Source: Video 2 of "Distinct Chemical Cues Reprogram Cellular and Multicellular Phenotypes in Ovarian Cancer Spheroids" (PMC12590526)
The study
The authors grow OVCAR-3 cells, a human epithelial ovarian cancer line, in suspension over agarose so that they aggregate. They call solid cell masses "moruloids" and hollow ones with a fluid-filled central lumen "blastuloids". They film these aggregates and test how the chemical environment affects their structure.

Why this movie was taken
It is part of the basic description of blastuloids, with no chemical treatment mentioned for it. The cells constitutively express E-cadherin, a cell-cell adhesion protein, fused to a green fluorescent protein (called GFP in the text, although the methods name a YFP vector). Green marks cell-cell junctions and lets cell shapes be seen. It is a single-panel live fluorescence time-lapse showing several aggregates in one field; live imaging was at 37 °C, normally with 5% CO2. The printed clock runs from 0 to 12 hr over 26 frames, so about half an hour per frame. Scale bar 50 µm.

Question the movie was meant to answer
Do the shape of the blastuloids, the shapes of their cells and the arrangement of cell-cell junctions change over time, and if so, how do they relate to one another?

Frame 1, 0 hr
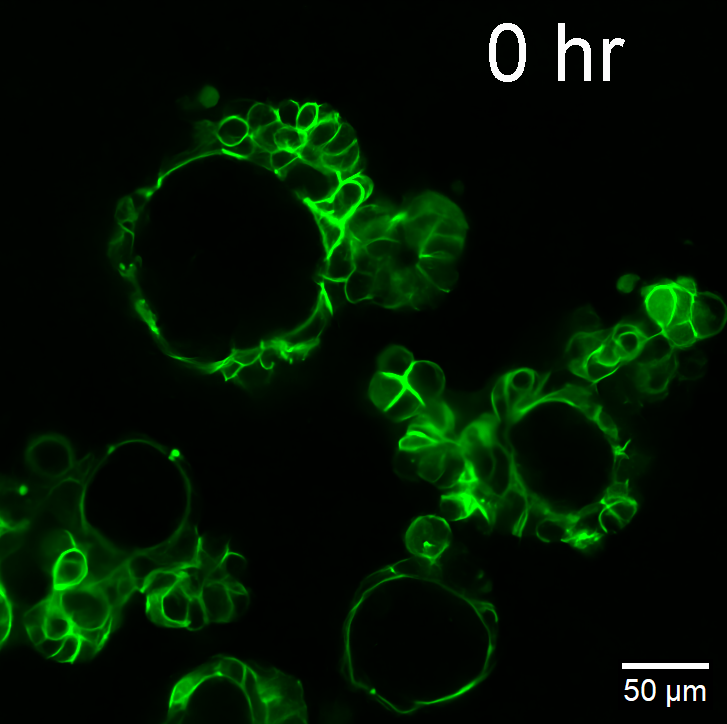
These OVCAR-3 aggregates are held together by E-cadherin, which binds its counterpart on the neighbouring cell and anchors through catenins to cortical actin. In some other lumen-forming epithelia, notably the mouse blastocyst, ion-driven water entry raises pressure in a sealed cavity and stretches the wall while junctions and actomyosin resist it; kidney-cell cysts can instead shape a lumen with little pressure (PMC8460836). Blastuloids may resemble the first case. The movie asks whether lumen size, cell shape and junction layout change together over 12 hours.

At the start, the blastuloids already hold open lumens, from roughly 60 µm to about 110 µm across in the largest. The largest one's wall is uneven: along much of the circumference the cells are flattened into a thin sheet with junctions running nearly parallel to the lumen surface, as expected if they are under tension, while on one side rounder cells pile up in several layers. Another blastuloid has an almost uniformly thin lining. Beside the largest one, a compact lobe arranges wedge-shaped cells around a small dark centre, with junctions converging on it like a rosette; this may be an early lumen, but one optical section cannot prove it. In a nearby four-cell cluster, E-cadherin is concentrated at the shared contacts and sparse on free surfaces, so the reporter does mark cell-cell contacts. Whether any wall is filling, holding or leaking cannot yet be told.

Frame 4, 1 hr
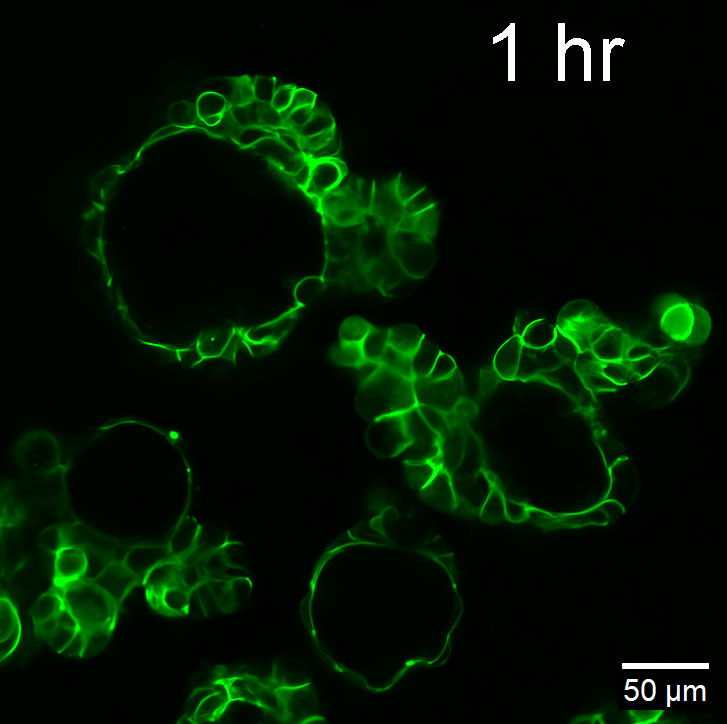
All four blastuloids are probably filling at first, with fluid entering their lumens faster than it leaks out and their walls yielding. The largest lumen widens from about 105 to 125 µm along one axis, and the lower-left one from about 60 to 70 µm. Beside the lumen-lobe boundary, the large blastuloid's thick, angular junctions give way to a thin lining, while the piled-up cells stay rounded, so stretch seems concentrated where the wall is already thin.

The blastuloid next to the four-cell cluster changes most, mainly in the second half-hour: its round lumen becomes an oblique oval, and short junctions on its lower side are replaced by long ones parallel to the cavity. Stretching would do this, but its attached clusters also change appearance abruptly, so rotation into a new section contributes.

The uniformly thin blastuloid widens only modestly, from about 79 to 86 µm in the first hour, then stops and slips to about 83 µm. Its lower wall gains an inward fold from the second half-hour, while the lumen is still at its widest, so the fold may mark local contraction or early slack before the size changes. The blastuloids are therefore not changing in step.

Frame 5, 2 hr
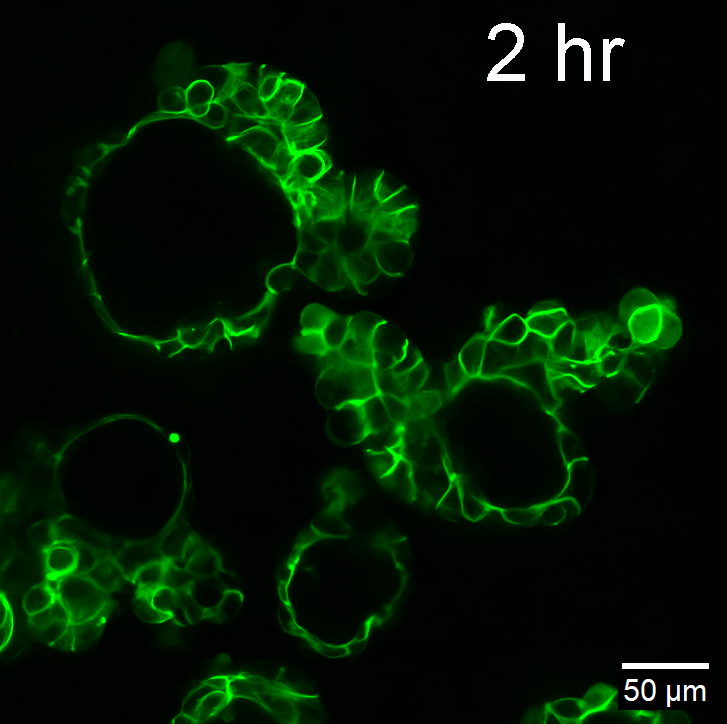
The uniformly thin blastuloid has probably lost fluid. Its lumen shrinks from about 83 to 65 µm across, and its lining, previously almost a single line, now resolves into inner and outer contours joined by short junctions. The wall cells appear to thicken inward and outward as stretch is released, as expected if elastic and actomyosin tension shortens them when pressure falls. The inward fold seen at 1 hr, still present, was probably early slack. The faint, interrupted upper wall could be a leak, but may simply lie out of focus; a slice nearer the pole could also account for some of the shrinkage.

The blastuloid beside the cell cluster becomes rounder and slightly shorter, and its side wall more angular, so its earlier elongation did not continue. The largest and lower-left lumens roughly hold their size, so their filling has slowed. In the lobe, wedge-shaped cells now ring a clearer dark centre, strengthening the case for a small lumen.

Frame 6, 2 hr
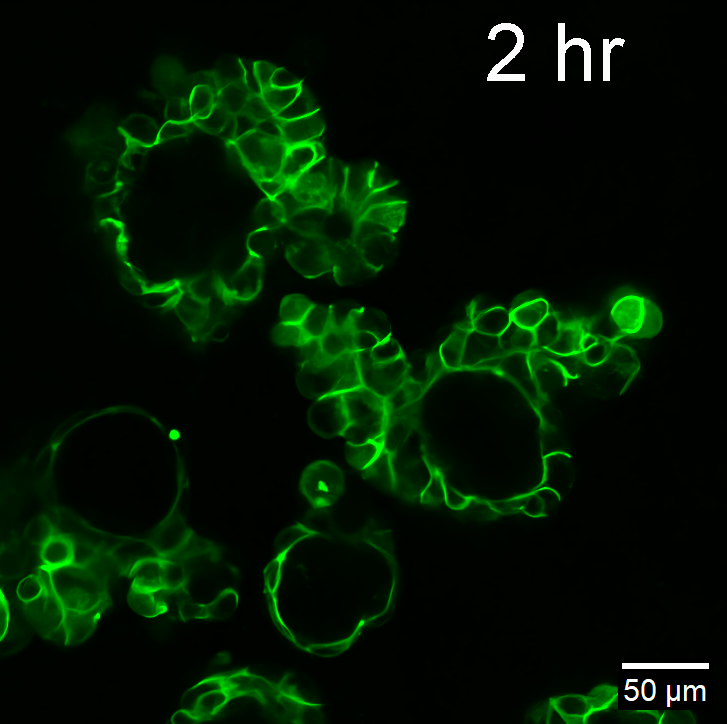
The largest blastuloid abruptly deflates: its lumen drops from about 122 to 81 µm in mean diameter within half an hour, losing roughly 70% of its volume if near-spherical. That speed suggests a breach, a transient junction opening or contraction squeezing fluid out, rather than slow resorption, although no leak site is visible. The thin lining recoils as a thicker layer of rounded, bulging cells. Junctions that ran along the lumen become buckled or steeply angled to it, probably because released tension lets elastic and actomyosin forces shorten the cells. A shifted section could exaggerate the loss, but the adjoining lobe keeps its rosette and small dark centre.

The uniformly thin blastuloid now begins to recover, widening by only a few micrometres as its lining thins and smooths, so its earlier loss appears reversible; refilling would require its wall to have largely resealed. The blastuloid beside the cluster and the lower-left one barely change, arguing against a field-wide osmotic cause.

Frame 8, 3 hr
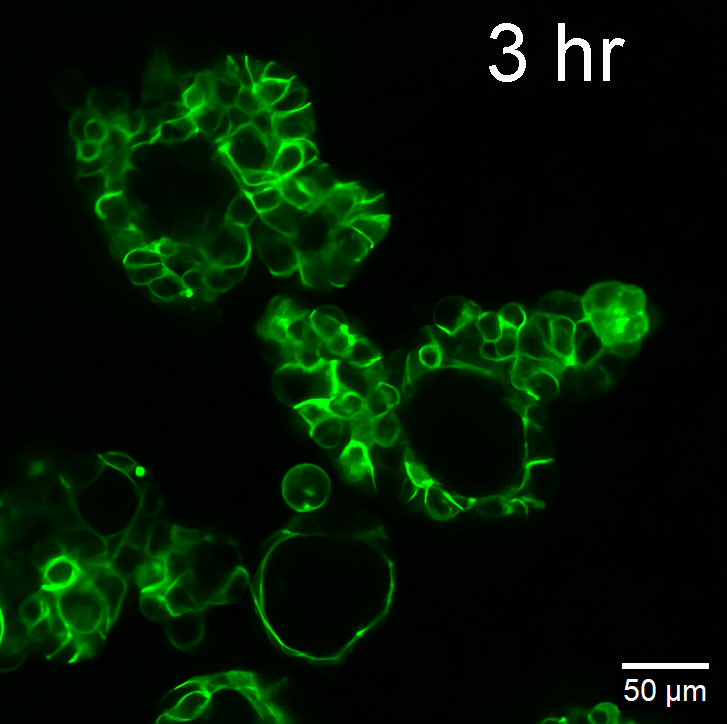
The lower-left blastuloid now deflates, and most of the loss comes in the first half-hour. Its lumen falls from about 75 to 46 µm across and then on to about 38 µm, nearly 90% of its volume if near-spherical. Again this is faster than slow resorption would suggest, so a breach or junction opening is likely, though no leak site is visible. A bright body on its thin wall moves inward with it, which supports true recoil over a changed section. The former sheet now shows cell outlines with visible depth, so its cells have shortened and thickened.

The largest lumen shrinks further, to roughly 50 µm, then reopens to about 60 µm while its wall stays thick, with rounded, stacked cells. Its collapse has thus taken up to an hour, in two steps. The reopening may mean resealing and refilling, but a tilted section could mimic it.

The uniformly thin blastuloid keeps refilling, to about 73 µm; its inner fold flattens and its junctions align into a nearly continuous line, reversing its earlier thickening. The one beside the cluster holds its size, so each lumen apparently cycles independently.

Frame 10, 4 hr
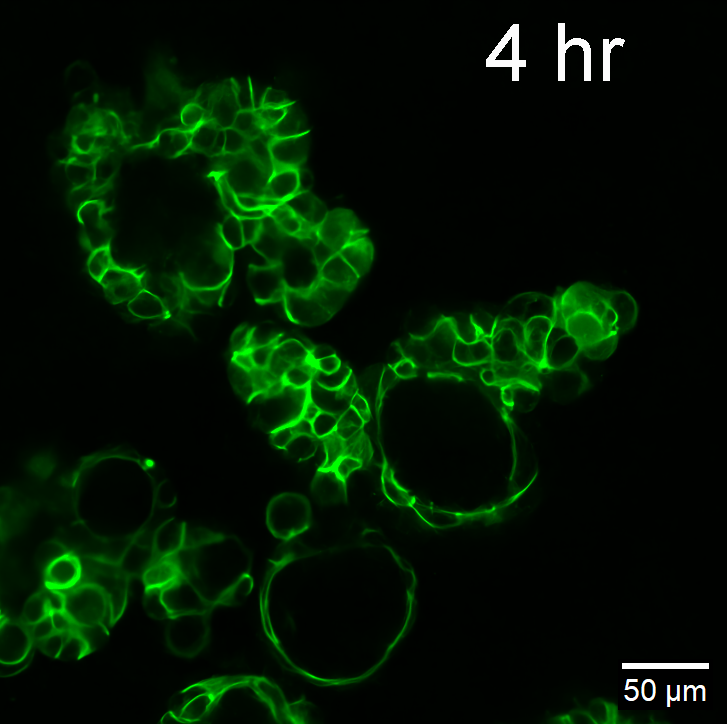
All four blastuloids are now probably in a filling phase, and refilling is slower than the abrupt collapses, as expected if ion-driven water entry is gradual but release is through a breach. The uniformly thin lumen widens from about 75 to 85 µm under a smooth, taut lining. The lower-left one recovers from about 38 to 48 µm and rounds up, so it has regained only a small part of its former volume.

The largest lumen lengthens from about 67 to 76 µm, while its outer wall goes from stacked cells toward a single row. This favours resealing and refilling, which I earlier could not separate from tilt, although its lining remains irregular.

The blastuloid beside the cluster grows from about 72 to 79 µm. Its lower wall keeps short, outward-pointing junctions through the first half-hour, then shows long ones parallel to the cavity, consistent with cells flattening under stretch; rotation could contribute because its attached cells also change appearance. The lobe keeps its small dark centre as a cleft opens between it and the large blastuloid.

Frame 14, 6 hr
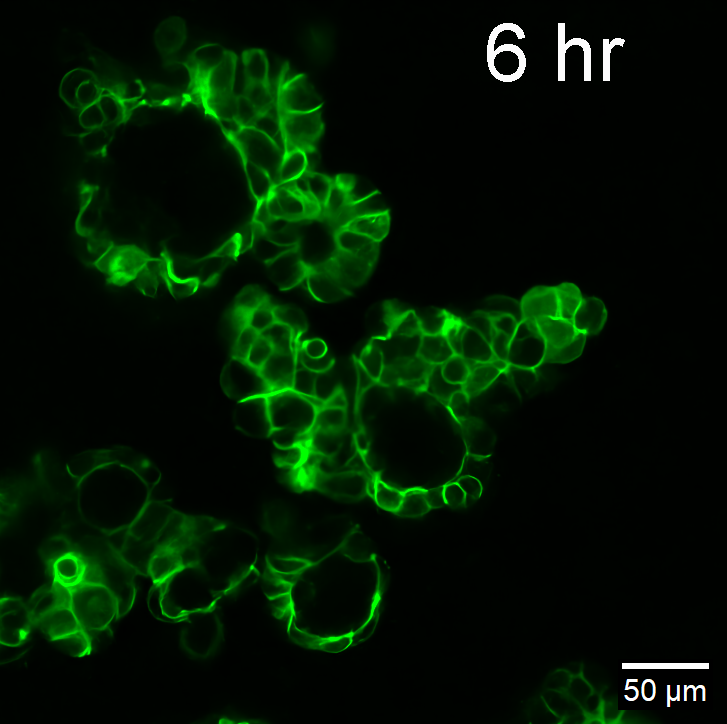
Filling gives way to renewed deflation in the smaller blastuloids, while the largest keeps expanding. The uniformly thin blastuloid drops first, from about 83 to the low 60s of µm within half an hour, partly refills to about 70, then falls to about 50. Its taut lining becomes thick and angular, with stacked junctions on one side.

The blastuloid beside the cluster first stretches to roughly 85-90 µm. Over the last hour its wall turns ragged and its lumen shrinks in two steps, through about 77 to about 60 µm, as rounded cells replace the thin sheet. This suggests overstretching followed by a breach, though no leak site is visible. The lower-left lumen fills to about 57 µm, then drops to about 39, losing roughly two-thirds of its volume.

All three smaller lumens fall in the final half-hour, weakening my claim of independent cycling; a common disturbance or focus shift may contribute. The largest lumen nevertheless widens to about 85-90 µm with one brief pause, and junctions bordering the piled-up cells align along it. The lobe's radial cells now surround a clear, small probable lumen.

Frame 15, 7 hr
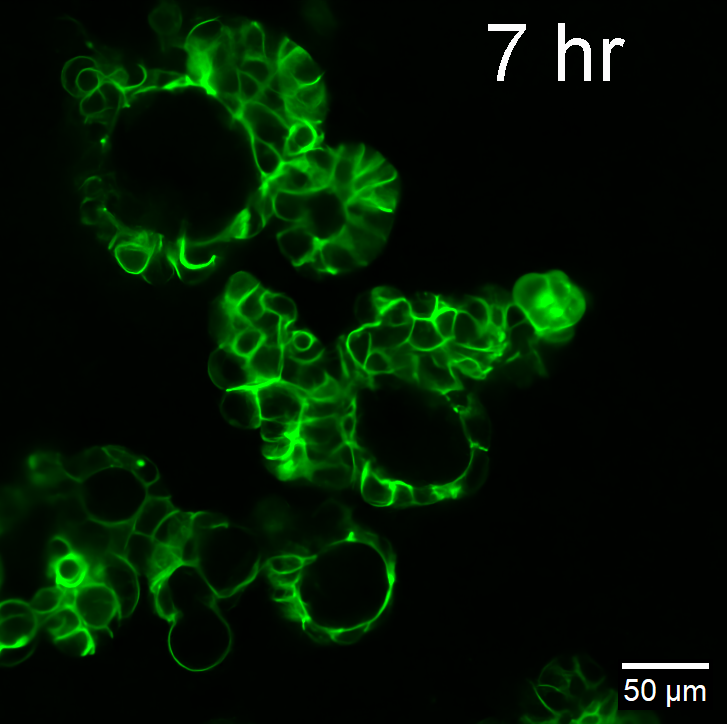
The wall is being re-tensioned after the last deflations, but not everywhere. The uniformly thin blastuloid, ragged at 6 hr, regains a closed, nearly circular lumen edged by junctions that run along it. Its diameter rises only slightly, to about 52 µm, so the lining has tightened more than the lumen has grown; a few stacked cells on one side remain unstretched. The blastuloid beside the cluster widens from about 60 to 66 µm. The lower-left lumen instead flattens slightly, so recovery is not synchronous. The largest lumen holds near 87 µm, stretched where thin while its piled-up cells keep their angular junctions.

In the aggregate next to the lower-left blastuloid, a thin-walled bubble about 36 µm across bulges out through what looks like a narrow neck, where only a dim, smaller rounded profile was visible before. Pressurised fluid may be pushing out a weak wall region, though a swollen cell or a structure moving into focus could look similar. The lobe keeps its small probable lumen, ringed by more columnar, radially aligned cells.

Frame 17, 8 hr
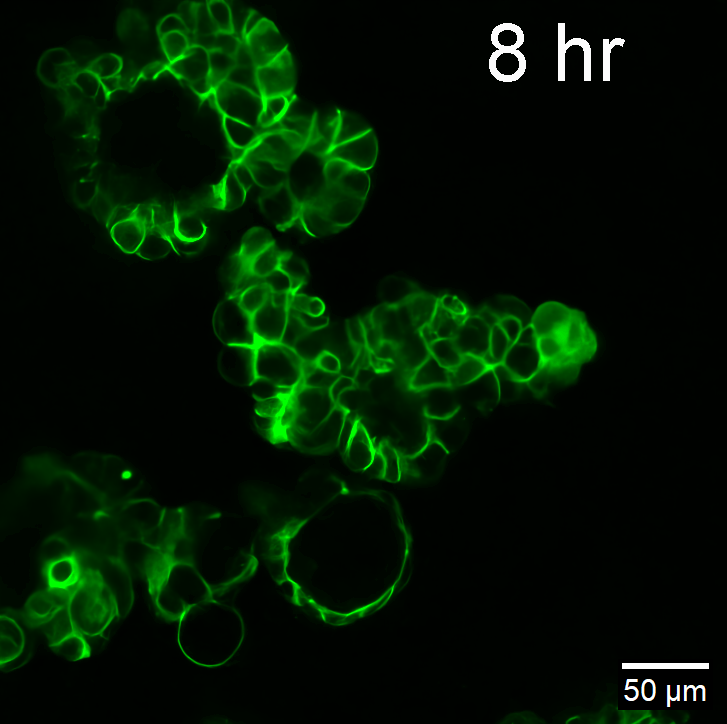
Filling ends in collapse for two blastuloids while a third keeps inflating. The largest lumen first widens from about 87 to 94 µm, then falls to about 73 µm in the second half-hour, losing about half its volume if near-spherical. The one beside the cell cluster holds near 68 µm, then shrinks to a ragged cavity of roughly 45 µm. There the single row of wall cells, whose inner junctions followed the lumen, gives way to steep, outward-pointing junctions between rounded cells, as expected when wall tension is released. The largest shows less of a switch: rounded cells with curved junctions were already present in its lower wall and now crowd together, while the stretch of lining between them and the lobe shortens. Breaches are probable in both, though none is visible.

The uniformly thin blastuloid fills throughout, from about 52 to 61 to 70 µm, and its stacked cells flatten into the lining. This opposite behaviour argues against a field-wide osmotic or focus change, although the paired collapses remain unexplained. The lower-left lumen blurs, so deflation cannot be separated from defocus.

The bubble now has a complete E-cadherin outline, weakening my open-neck reading; it may be a swollen cell or a sealed-off cyst.

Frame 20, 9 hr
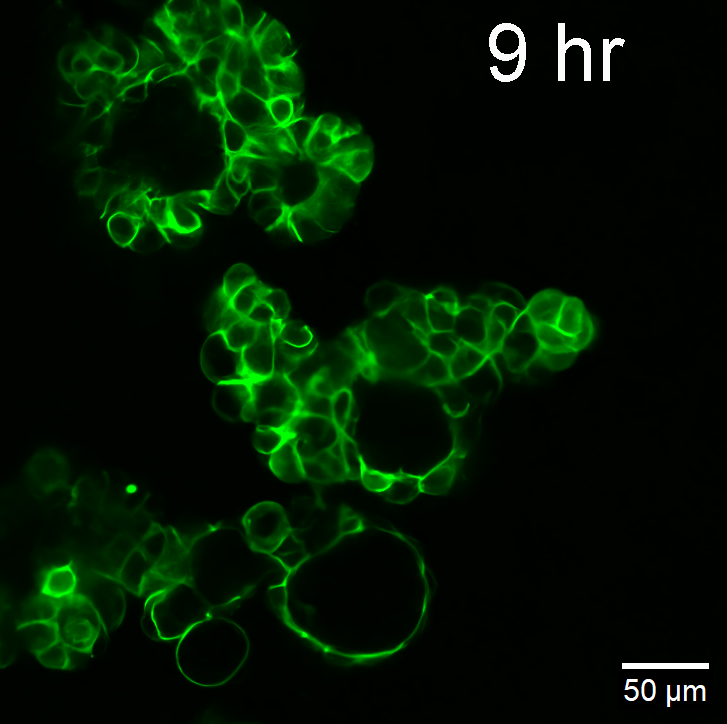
The blastuloid beside the cell cluster reseals and refills soon after its collapse. Its ragged cavity, about 45 µm across, becomes a sharply bounded lumen of roughly 50 µm within half an hour, then widens more slowly to about 55-58 µm. On its lower side, the steep, outward-pointing junctions of rounded cells give way to a single row whose inner edges run along the cavity, as expected when pressure re-stretches the wall. The quick sharpening suggests that a shifted section exaggerated the collapse I described at 8 hr.

The uniformly thin blastuloid keeps filling, from about 70 to 78 µm, and most of its remaining stacked cells are drawn into a nearly single-line lining. The largest, by contrast, goes on shrinking slowly, from about 74 to 67 µm, which is about a quarter of its volume, behind a thick, irregular wall. It is probably still leaking, so its deflation has a slow tail after the abrupt step.

The lobe's probable lumen stays near 20 µm among radially arranged cells, so it persists without clear growth. The bubble remains closed and swells slightly, to about 40 µm.

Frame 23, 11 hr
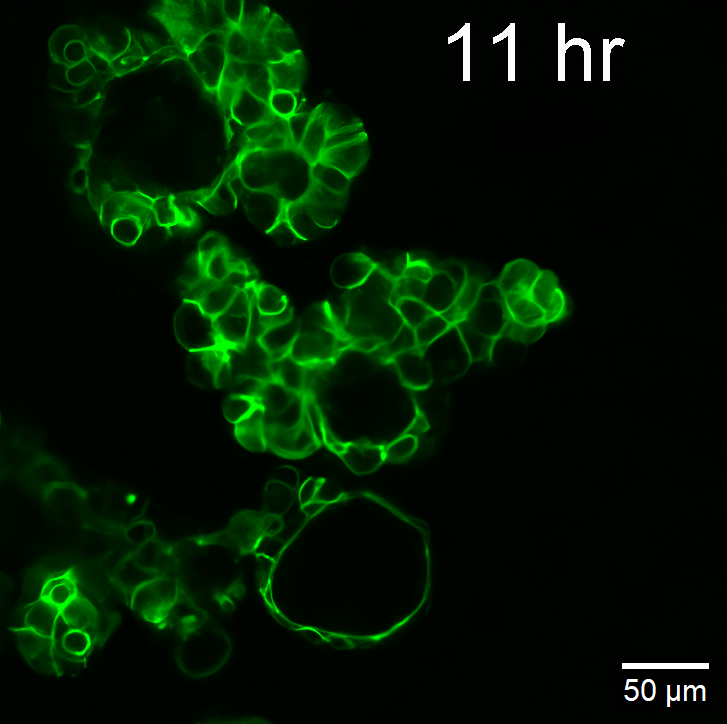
The blastuloid beside the cell cluster runs through a whole small cycle. Its lumen first fills from about 57 to 63 µm across and becomes nearly circular, then drops to roughly 45 µm within half an hour. Rounded cells bulge outward from its lower wall, probably because a leak released the tension, though none is visible. It then recovers to about 53 µm, with inner junctions again following the lumen. Repeated reversals suggest that E-cadherin adhesion survives each collapse.

The uniformly thin blastuloid stretches from about 80 to 90 µm along its longer axis in the first hour, then plateaus; its lower wall shows closely spaced inner and outer contours rather than marked thickening. The largest widens from about 67 to 80 µm, so filling again outpaces leakage there, probably because its wall has resealed.

In the lobe, the probable lumen, still about 20 µm wide, becomes a kidney-shaped space near 39 µm in the last half-hour. Neighbouring cavities may have joined, but a new section or an adjacent swollen cell could look similar. The bubble fades and reappears dim and smaller, so its earlier apparent swelling may reflect focus.

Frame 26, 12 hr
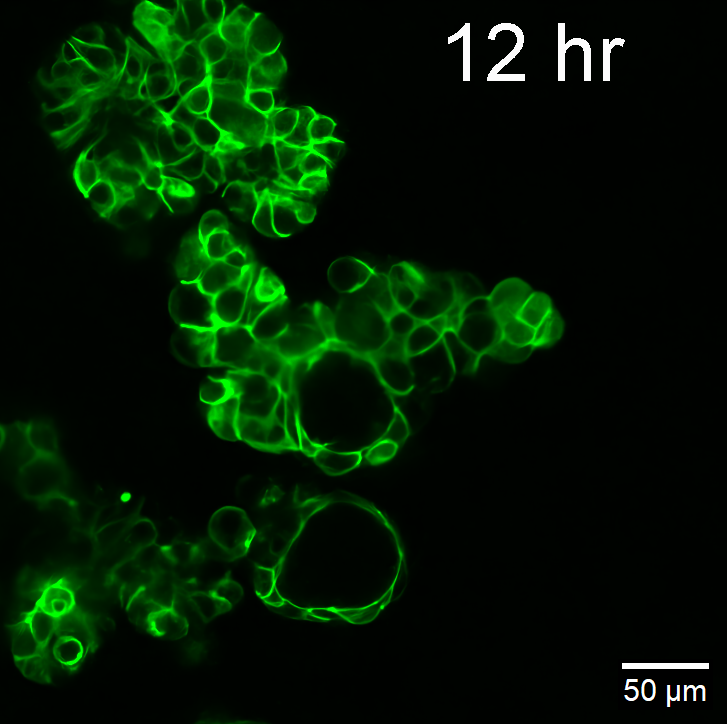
The two largest blastuloids deflate in the same half-hour, again faster than they refill, which suits a breach, though none is visible. The uniformly thin one drops from about 90 to 61 µm, and its taut lining becomes a thick wall with short, steep junctions between inner and outer contours. It then recovers slowly to about 70 µm as those junctions flatten along the lumen, so its wall has probably resealed.

The largest instead keeps closing. Its 82 µm cavity becomes ragged, then nearly disappears, and tall cells now point toward a small dark remnant. Released stretch probably lets them shorten along the wall and lengthen radially, though a shifted section may exaggerate the loss.

The lobe's kidney-shaped space also shrinks among packed cells, so its widening was not lasting growth. The bubble disappears, by rupture, detachment or defocus. The blastuloid beside the cluster rounds up to about 56 µm with its lining intact, so the collapses are not field-wide. Lumen size, cell shape and junction direction thus change together.

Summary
OVCAR-3 blastuloids behave as pressurised epithelial shells: E-cadherin joins the cells into a wall around a lumen. Water entry driven by ion transport probably fills the lumen, while junctions and actomyosin resist the stretch, as known in the mouse blastocyst though not in every epithelium (PMC8460836); neither pressure nor flow was measured here. Over 12 hours, lumens filled over hours and repeatedly lost most of a filling step within half an hour to an hour: the largest half-hour losses were about 24-38 µm in diameter, while half-hour gains stayed near 11 µm or less. The largest widened to about 125 µm, collapsed between 2 and 3 hr to about 50 µm, refilled to about 94 µm near 7 hr, dropped again, and was almost closed at 12 hr. The uniformly thin blastuloid dropped near 2, 5, 6 and 11 hr and refilled after each. The one beside the cell cluster dropped near 6, 8 and 10 hr, losing its clear outline at 8 hr, and had a round lumen again at 12 hr. The lower-left blastuloid collapsed near 3 hr, refilled to about 57 µm, collapsed again at 6 hr and was then lost to blur. Recovery implies that walls reseal, although no breach was seen.

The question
Yes, all three change, and they change together. When a lumen is wide, wall cells are flat and junctions run along it; when it shrinks, cells round up or become tall and junctions turn outward or buckle. The largest blastuloid shows this from 0 to 2 hr and at 12 hr, the thin one at 2, 5-6 and 11 hr, and the one beside the cluster in both directions from 6 to 12 hr. Piled-up cells respond less. The movie answers clearly that they change and are correlated, but only partly how they relate: single sections of drifting, rotating aggregates at half-hour intervals cannot show whether pressure loss or cell contraction comes first.

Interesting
1. Slow filling and faster collapse, mostly out of step between aggregates although three fell together at 6 hr, resemble Hydra spheroids, which inflate osmotically until the tissue ruptures (PMC8664257). I am fairly confident of the asymmetry, less so of a breach: each blastuloid collapsed from several different sizes (the thin one from about 69 to 86 µm), so there is no fixed stretch limit, and contraction could also expel fluid. Fast 3D imaging with fluorescent dextran in the medium could catch leaks; blocking ion transport should slow filling, and inhibiting myosin would test active contraction.

2. Successive peaks fell in three blastuloids (largest about 125, 94, then 80 µm; beside the cluster about 87, 71, 67; lower-left about 75, 57), while the thin one returned to about 85 µm at 1, 4 and 11 hr. Repeated rupture may weaken or thicken a wall unevenly. Confidence is low, because section shifts could contribute. Volume tracking across many blastuloids over days would test it.

3. The lobe's wedge-shaped cells ring a small probable lumen, and the collapsed largest blastuloid's tall cells fan toward its remnant. Radial packing may be the low-tension state of the same wall, or a sign of new lumen formation. Confidence is moderate to low. Apical and tight-junction markers (podocalyxin, ZO-1), with deliberate puncture of a full lumen, could separate these.

